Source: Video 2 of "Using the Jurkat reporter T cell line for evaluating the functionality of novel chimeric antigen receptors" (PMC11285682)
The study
The authors put chimeric antigen receptors (CARs) with a SIRPα-derived spacer (FiCARs) into a human Jurkat T cell line carrying fluorescent reporter genes, and test receptor expression, signalling and cytotoxicity with target cells.

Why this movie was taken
It is part of the live imaging of Jurkat reporter cells cocultured with Nalm-6 cells (CD19-positive human B-lineage leukaemia) in poly-L-lysine-coated wells. The Jurkat cells most likely carry FiCAR1, which targets CD19; mock-transduced cells were the control. No caption is supplied, so it is unsure whether this file is the reporter-activation or the target-killing movie. Grey is phase contrast; green is most likely eGFP, the reporter of NFAT transcription factor activity in the Jurkat cells. The two cell types carry no separate labels. Single panel, Cell-IQ microscope; pictures were taken every 5 min during 22 h of monitoring, but this file has 37 frames and no clock, so its time span is unknown. No scale bar.

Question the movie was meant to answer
How do the reporter signal and the behaviour and condition of the cells change, if at all, over time in coculture?

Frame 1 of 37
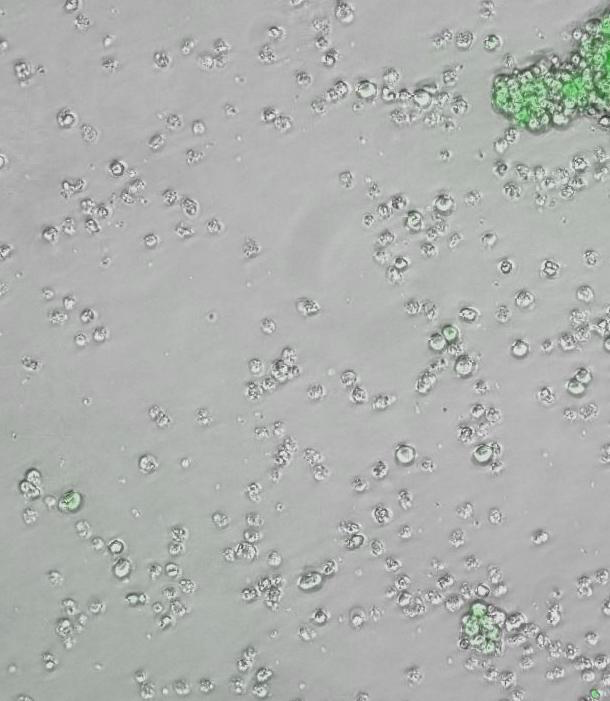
This coculture pairs Jurkat T cells, probably carrying a CD19-directed FiCAR, with Nalm-6 leukaemia cells that display CD19. From other work, CAR clustering at a cell contact lets Lck phosphorylate the receptor's CD3ζ tail. ZAP-70 and PLCγ1 then raise calcium, calcineurin sends NFAT into the nucleus, and NFAT drives eGFP. Because eGFP must be transcribed, translated and matured, and then persists, it reports signalling over past hours rather than the present moment; in a related Jurkat reporter line, positive cells peaked only about 24 h after stimulation [PMC5915142].

Signalling seems to have happened already: eGFP is concentrated in two multicellular aggregates, one large and one small, while most scattered cells show little or none. That fits activation through sustained contact, though adhesion among activated Jurkat cells could also build clusters, and stacked cells add up signal. Tonic CAR signalling cannot be excluded without a control, but the group that made FiCAR1 and FiCAR2 reports no significant target-independent signalling in Jurkat reporter cells [PMC11285650].

The culture is also in mixed condition. A minority of single cells are smooth, round and refractile, probably intact, and a few of these carry eGFP. Many others are small, crumpled and granular, as expected of dying or dead cells. Without lineage labels these could be Nalm-6 or Jurkat, and Jurkat cells are generally weak killers, so CAR-directed killing cannot be assumed. The question now is whether eGFP spreads and whether the intact cells survive.

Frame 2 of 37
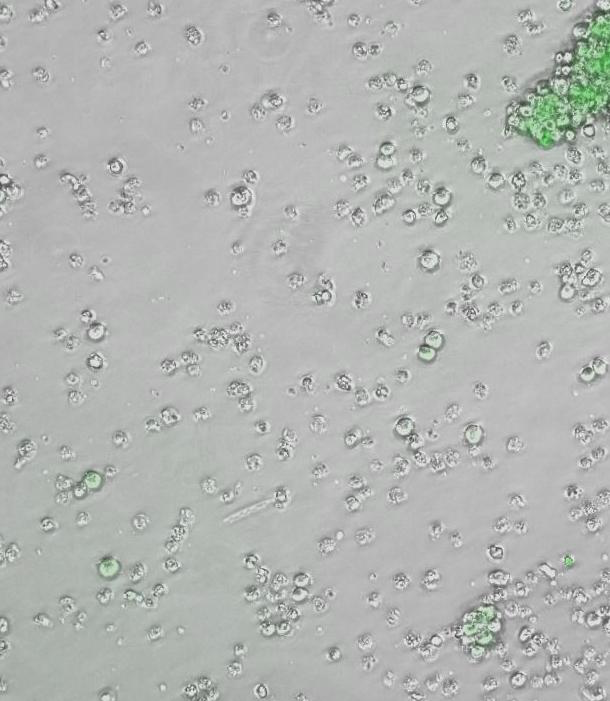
The activated cells keep their hold on one another while loosely attached cells move around them. Both eGFP-bearing aggregates persist, and the large one changes its outline to a tapered, ragged edge with single cells at its border. Continued cell-cell adhesion with remodelling at the rim could explain this, although drift of the whole clump may contribute. Most scattered cells have changed position and neighbours, so few can be followed, and passive displacement explains this more simply than migration.

NFAT reporter output shows no clear spread. A few isolated, smooth, round cells carry weak eGFP, including both members of a touching pair, so reporter-positive Jurkat cells can be outside the aggregates and still look intact. Their eGFP may be left from earlier contacts. Crumpled cells remain abundant and mostly lack eGFP. This does not identify them as Nalm-6, because Jurkat cells may never have activated, or may have leaked eGFP as their membranes failed. No individual killing event can be resolved.

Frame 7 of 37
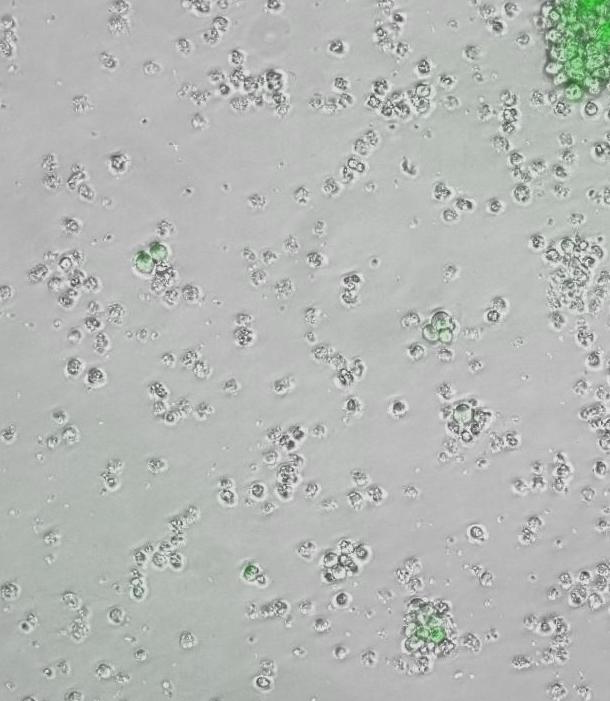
The eGFP-positive cells are joining others and holding on, so adhesion is building small clusters away from the large aggregate. Two weakly positive single cells approach, meet and stay together. The other positive pair rotates without separating, and a larger smooth cell touches and appears to leave it before joining to form a trio. These repeated, lasting contacts point to selective adhesion, probably LFA-1 binding ICAM-1, although drift could still bring the cells together.

Another weakly positive round cell gains a rosette of granular cells, and the small aggregate becomes fringed by them. These could be Nalm-6 targets engaged through CD19, or dying cells of either type sticking nonspecifically.

Reporter output rises at most modestly, in the newly joined left-hand pair, where overlap could add signal. Fewer smooth cells remain single, partly because they have entered clusters, so their scarcity is not itself evidence of death. No contact is seen to end in lysis.

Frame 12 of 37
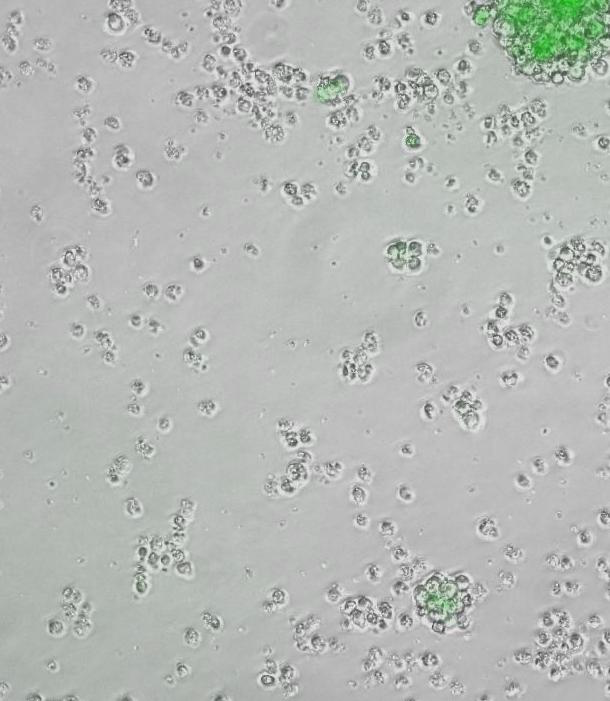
The activated cells stay bound to one another, and their clusters become more compact. The positive pair travels a long way without separating, fast at first and then slowly as it nears a band of granular cells. It brightens only when one member lies over the other, and its total eGFP stays roughly level, so this is not new reporter output. The trio becomes a tight group of at least four, probably by recruitment, since no division is seen. The small aggregate rounds up, as expected if cortical tension and adhesion pull cells together. One bright positive single cell crosses much of the field in the pair's general direction. It brushes past other cells but keeps a small eGFP-poor round body at its surface, perhaps a bound target, a dead remnant or a bleb. Currents could carry both.

The large aggregate shows a positive core and a rim of mostly eGFP-poor cells, perhaps targets or unactivated Jurkat cells. More of it has moved into view, so its larger bright area does not show rising NFAT output. The weakly positive rosette cell dims as a second smooth, eGFP-poor cell joins it and granular neighbours drop away. The two smooth cells stay joined without stronger reporter output, though focus or rotation could hide signal. Lysis is still not seen.

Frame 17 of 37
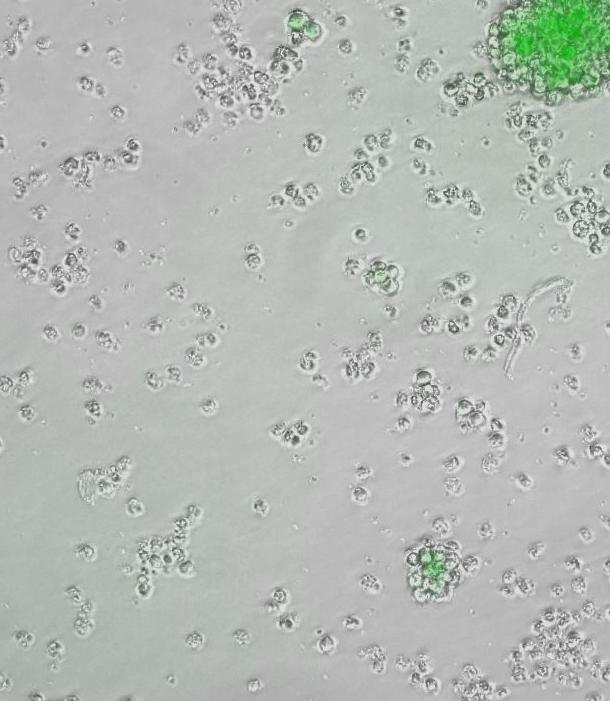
Adhesion among intact cells is proving durable, while contacts with granular cells mostly come and go. The positive pair leaves the granular band early and then lingers beside it, still joined. One exception to the loose contacts is a small, dark eGFP-poor cell that stays lodged against the cleft between the pair's members; it could be an engaged target or a dying cell stuck there. The four-cell cluster turns and reshapes without breaking up, even as granular cells brush past, and the two smooth cells of the former rosette also stay together. Loose granular groups beside the small aggregate move off, leaving its smooth outer cells clearer. Those fringe cells were therefore probably not firmly held through CAR–CD19 binding. The bright single cell also touches a granular group, detaches and leaves view. A stray fibre crossing much of the field suggests that currents carry much of this traffic, although a minority of granular cells now hold their place, probably stuck to the coated floor.

The large aggregate rounds further, as would follow if cohesion minimises its exposed surface. It keeps a positive core and eGFP-poor rim, although stacking makes its centre look brighter. The small aggregate's total eGFP has crept up by about a quarter since frames 4–9, while the pair's has not. Recruited positive cells or continued NFAT-driven synthesis could explain this. Scattered cells show no convincing new activation, and no contact visibly ends in lysis.

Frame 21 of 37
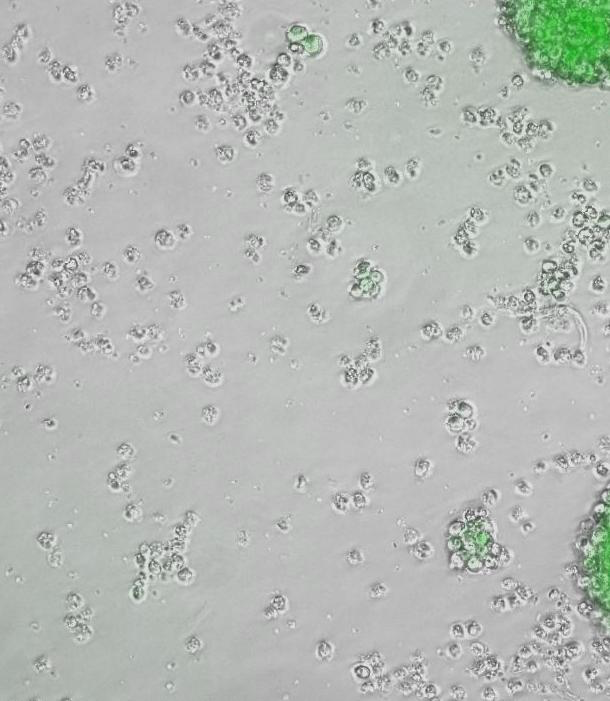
Adhesion continues to gather intact reporter-positive cells into compact groups, and one new group forms during this interval. Beside the stray fibre, a weakly eGFP-positive cell appears among loose cells early on, and the group then tightens into a cluster of smooth and granular cells with patchy weak eGFP. The positive cell may be the one that had been sitting on a nearby granular group, so recruitment of an already activated Jurkat cell is likelier than fresh NFAT-driven expression.

The older contacts hold: the positive pair turns without parting, and the former four-cell cluster, now clearly more than four cells, reshapes as its members rearrange. The small aggregate shifts and its outline becomes more irregular, yet it keeps its positive core.

A second large positive aggregate moves in at the field edge while the first partly leaves, so the extra eGFP area reflects transport, not rising reporter output. Granular cells remain abundant, with no visible lysis.

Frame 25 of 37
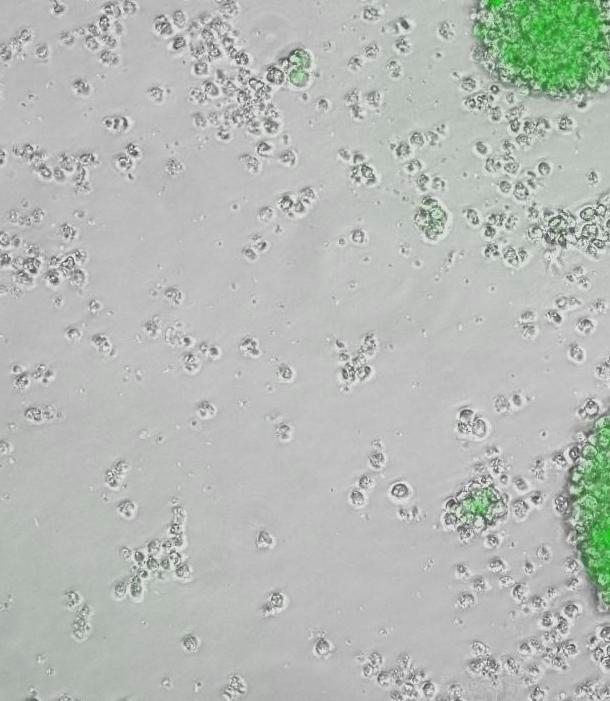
Adhesion keeps the reporter-positive groups together even as they are carried about and reshaped. The multicellular positive cluster barely moves at first, then travels quickly toward the granular cells near the fibre-associated group and slows there, without shedding its smooth members. A current probably carries it. The fibre-associated group itself moves to a larger group at the field edge and stays against it, still with one or two weakly positive cells. The positive pair again turns without parting beside its granular band.

The small aggregate rounds up, then becomes elongated and ragged, with granular cells around its rim, while its positive core persists. The irregular outline was therefore reversible, more likely rolling and cell rearrangement than progressive break-up.

Intact cells need not be visibly reporter-positive. The two smooth cells of the former rosette stay joined to a granular partner, and now show almost no eGFP. One was weakly positive early on, so it is more likely a Jurkat cell whose signal faded or is hidden; the other could be Nalm-6 or unactivated Jurkat. A large smooth cell, probably released from a granular group, passes others without lasting attachment.

Both large aggregates enter further, so the added eGFP area reflects transport. No new activation or lysis is evident.

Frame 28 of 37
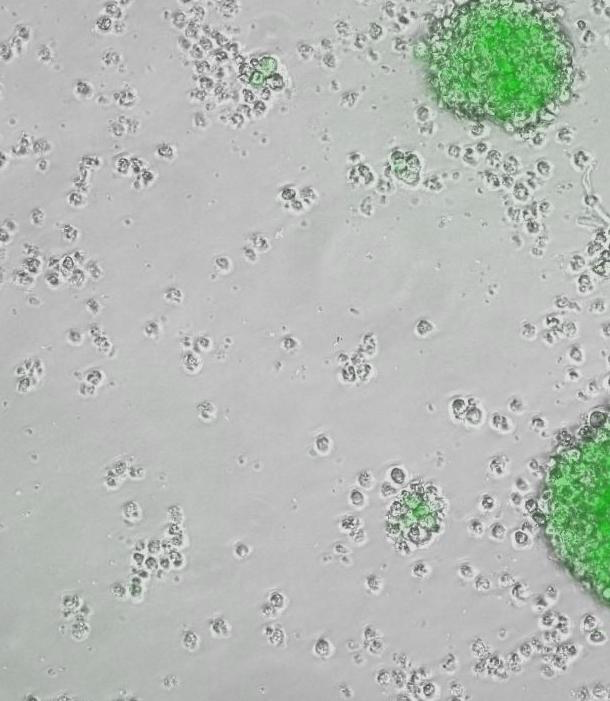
Reporter-positive cells keep their mutual adhesion while meeting new eGFP-poor neighbours. The positive pair, which had lingered beside the granular band, moves against it. One member briefly lies over the other, then both reappear pressed among smooth and granular eGFP-poor cells. Adhesion could be enlarging the group, perhaps through CAR–CD19 binding, but crowding would look the same, and neither cell brightens clearly once they separate.

The multicellular positive cluster makes one quick shift, probably with a current, then stays near a granular group without fusing with it. It loosens and compacts again as its cells rearrange. The small aggregate also rounds up again, then is carried up to a large smooth cell that has barely moved. Transport, rather than chemotaxis, therefore made this contact.

The first large aggregate, now almost wholly in view, shows a broad eGFP-poor rim around its positive core. Rotation or focus could widen the rim, so it does not show lost reporter. The small aggregate's total eGFP is by now about half above its frame 4–9 level. Either positive cells have joined it or its members still make eGFP, which the movie cannot separate. No new activation of scattered cells and no lysis is evident.

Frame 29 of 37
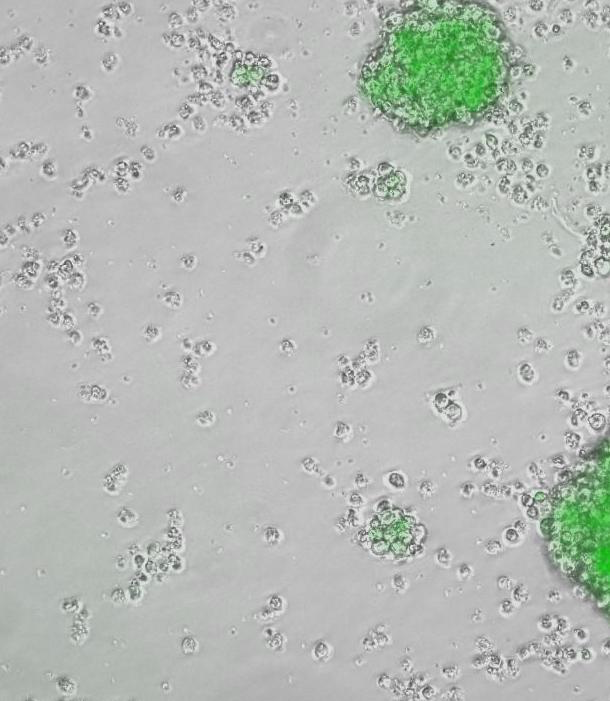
The reporter-positive cells keep their long-standing bonds, but a new contact can fail. The small aggregate separates from the large smooth cell, which again hardly moves, so touching was not enough for stable adhesion or CAR–CD19 engagement. The aggregate stays compact around its positive core. In contrast, the multicellular positive cluster rounds up and now presses against the neighbouring granular group. This may be early attachment, but could equally be transient crowding.

Both members of the positive pair remain together, now bordered by several smooth, eGFP-poor cells. Their neighbours could be Nalm-6 or unactivated Jurkat, and they show no clear gain in reporter.

The first large aggregate shifts past the loose cells below it and becomes more angular, while its positive area looks broader. Rolling probably explains this better than rapid eGFP synthesis. One bright cell appears beside the second large aggregate, probably carried in or exposed from its rim rather than newly activated. Lysis is still not seen.

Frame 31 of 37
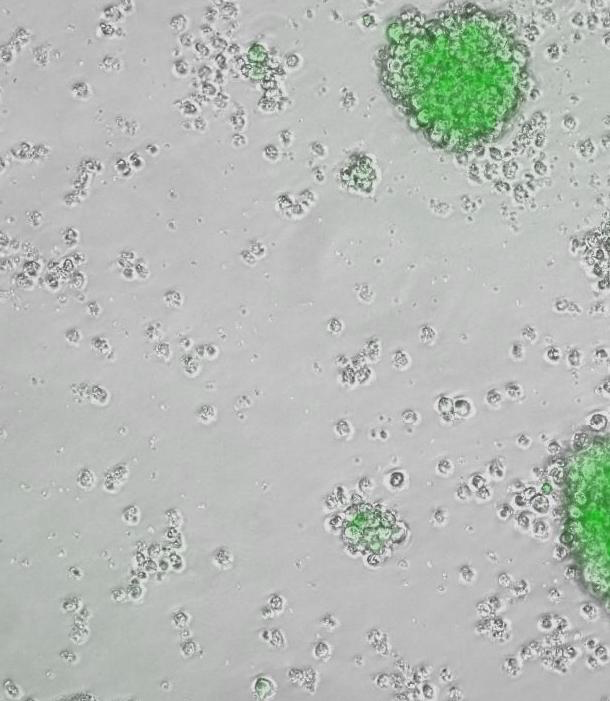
The reporter-positive cells keep their bonds to one another while many eGFP-poor neighbours prove exchangeable. The positive pair turns end to end without parting, but the ring of smooth cells pressed around it opens and one now sits apart. That weakens the idea of firm CAR–CD19 capture there and favours crowding. The multicellular positive cluster first keeps its granular neighbours at one side, then becomes a single compact body. It may have rolled over or incorporated them, or they may have detached. Its eGFP looks more diffuse, but the total is not lower, so its reporter is only rearranged.

The small aggregate becomes ragged again and touches granular cells, as before, while the large smooth cell beside it stays put.

The first large aggregate moves away and back, and its mostly eGFP-poor rim returns, with a few positive smooth cells at one side. Such a fast reversal supports rolling or focus, not reporter loss. The second recedes, leaving its bright companion among smooth eGFP-poor cells. A smooth, weakly positive cell appears at the field edge, probably carried in. No lysis is evident.

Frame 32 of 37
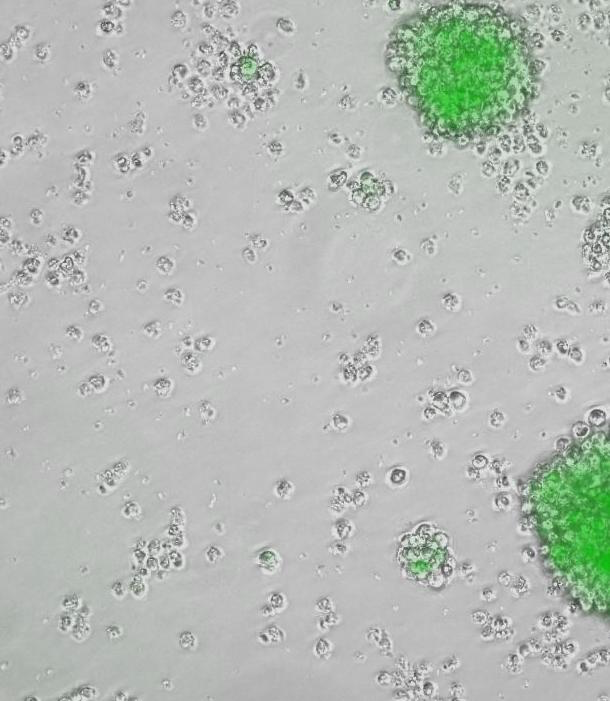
The reporter-positive cells keep their tight bonds to smooth neighbours but lose granular ones easily. The small aggregate is carried away from much of its ragged granular fringe, leaves several such cells behind, and becomes a compact ball of smooth cells around its positive core. That fringe was therefore mostly weakly attached, while cohesion in the ball held. The large smooth cell again stays put.

The multicellular positive cluster opens into distinct smooth cells, with its total eGFP about the same as before, so rearrangement rather than a change in reporter explains its look. The positive pair now shows one clear positive centre ringed by eGFP-poor cells. That centre is brighter than either cell was alone, while the total is unchanged, so one member probably lies on top of the other. The ring of neighbours can thus re-form, as crowding would allow.

A weakly positive round cell, probably the one seen at the field edge, moves far inward while nearby cells barely shift. It shows no polarised shape, so loose rolling is likelier than crawling. The second large aggregate advances over the place of its bright companion, which may have joined it or be hidden. New activation and lysis remain unseen.

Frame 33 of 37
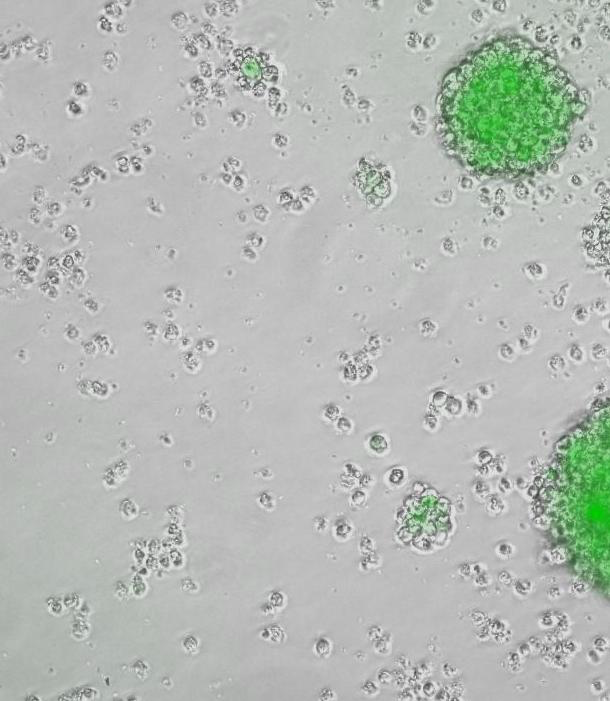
The reporter-positive groups stay cohesive through another round of transport, and their loosely held neighbours are again exchanged. The first large aggregate comes wholly into view as a compact sphere. Most of the granular cells that trailed from its lower side are gone, either swept off, rolled over or gathered beneath it, while its own rim holds.

The multicellular positive cluster tightens, and the granular cell beside it is no longer separate. Granular cells now cap one side of the cluster, so attachment is possible. The small aggregate is carried back near the immobile large smooth cell, its positive core intact, but no clear contact forms.

A weakly positive round cell, probably the inward-moving one, now lies near that smooth cell too. It remains round, which still favours rolling. At the former pair, a single positive centre stays tightly ringed by eGFP-poor cells. It is nearly twice as bright as either member had been, with the pair's total eGFP unchanged, so both cells are probably still there, stacked.

The second large aggregate recedes without exposing its bright companion, which may have joined it or been carried away. No new activation or lysis is evident.

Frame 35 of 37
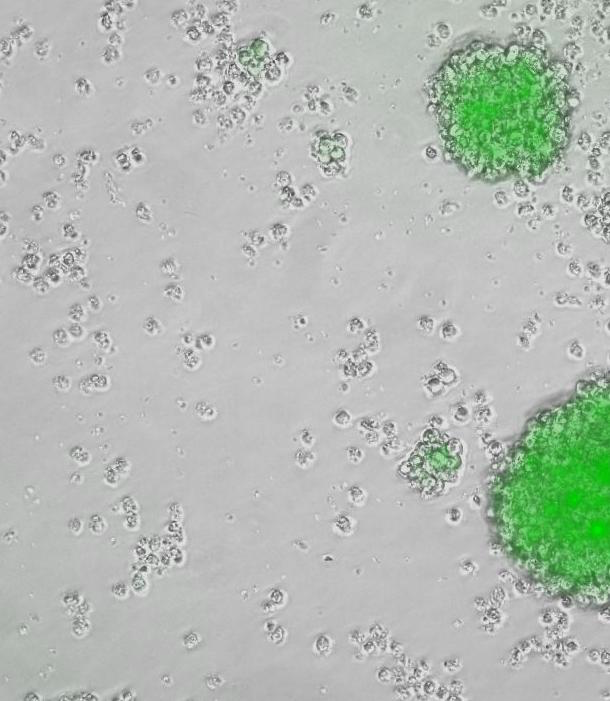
Reporter-positive cells regroup here without visibly losing their bonds. At the former pair, the surrounding eGFP-poor ring opens and both positive cells reappear side by side at the edge of the granular band, with one paler smooth cell against them. The hidden partner was therefore covered, not lost. Their total eGFP is no higher than before, so no fresh NFAT-driven expression is needed.

The multicellular positive cluster sheds its granular cap late in the interval and becomes a tight group of smooth cells, so that contact was not firm attachment.

The small aggregate is first carried to the place of the weakly positive round cell. That cell disappears as a separate cell, a round positive cell becomes distinct within the aggregate, and the aggregate's total eGFP steps up by at least what the lost cell carried. Capture through adhesion is likely, though continued synthesis could add to the rise and the cell could have been carried away. The large smooth cell has left its place, perhaps to become one of the round cells still free nearby. The aggregate then becomes ragged again.

The second large aggregate advances late and nearly reaches it, but a gap remains. Its larger eGFP area reflects transport. No lysis is evident.

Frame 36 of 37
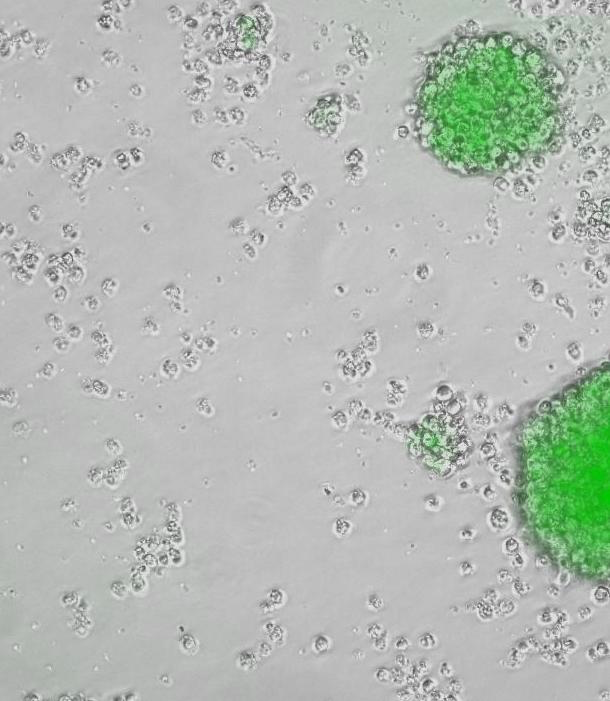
The reporter-positive groups keep their cohesion while contacts at their edges change again. The second large aggregate retreats without reaching the small one, and loose round and granular cells now lie along the strip it vacated. They were probably covered by the aggregate or only weakly held at its rim, so its dense margin need not consist entirely of bound cells.

The small aggregate now abuts the two smooth cells of the former rosette, which have stayed together in nearly the same spot for most of the movie, and a strand of granular cells trails from its other side. The aggregate moved to them, so transport made this contact. Its positive patches persist but look more dispersed, probably through rolling and rearrangement. Since an earlier contact with a large smooth cell failed, this touch does not yet show CAR–CD19 binding.

At the former pair, eGFP-poor cells again surround the two positive cells, so the opening was reversible. The multicellular positive cluster is carried closer to that group and its smooth members become less distinct, with granular cells beside it. No new activation or lysis is evident.

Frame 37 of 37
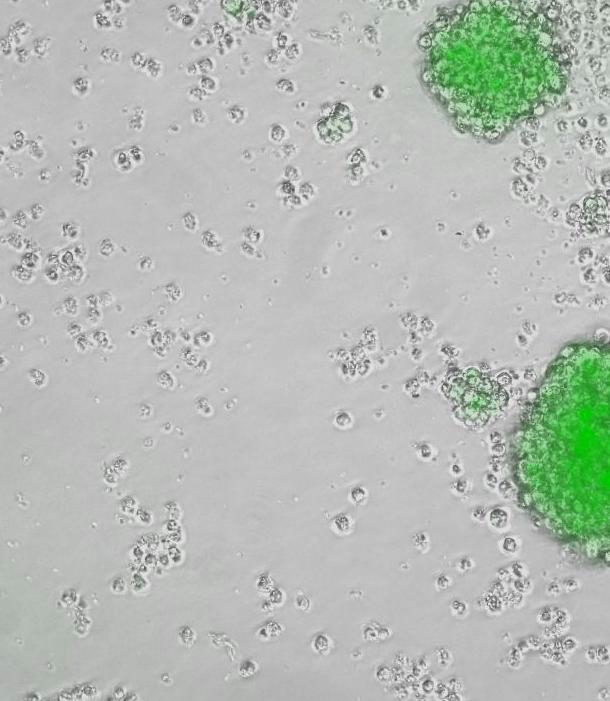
The reporter-positive groups end the movie as they spent it: cohesive among themselves, while looser neighbours are exchanged. The small aggregate moves toward the second large one and rounds up, leaving much of its granular strand behind, so that strand was weakly held. The two smooth cells it had touched are no longer separate; one may be the large smooth cell at its rim, so they were perhaps retained, but one interval cannot establish CAR–CD19 binding. The two aggregates do not clearly fuse.

The multicellular positive cluster becomes a tight rosette of smooth cells, freed from its granular neighbours. The former pair's group is partly carried out of view. The group at the field edge below the first large aggregate again shows smooth cells with faint eGFP, as it did on and off before, so rotation explains this more simply than sudden NFAT-driven expression.

Across the movie, adhesion reorganised cells that had largely been activated beforehand. The small aggregate ends with roughly 60% more total eGFP than in frames 4–9, through recruited cells, continued synthesis or both, while the positive pair stayed level and scattered cells did not switch on. Granular cells stayed abundant. With no resolved lysis, lineage labels or control, killing remains unproven.

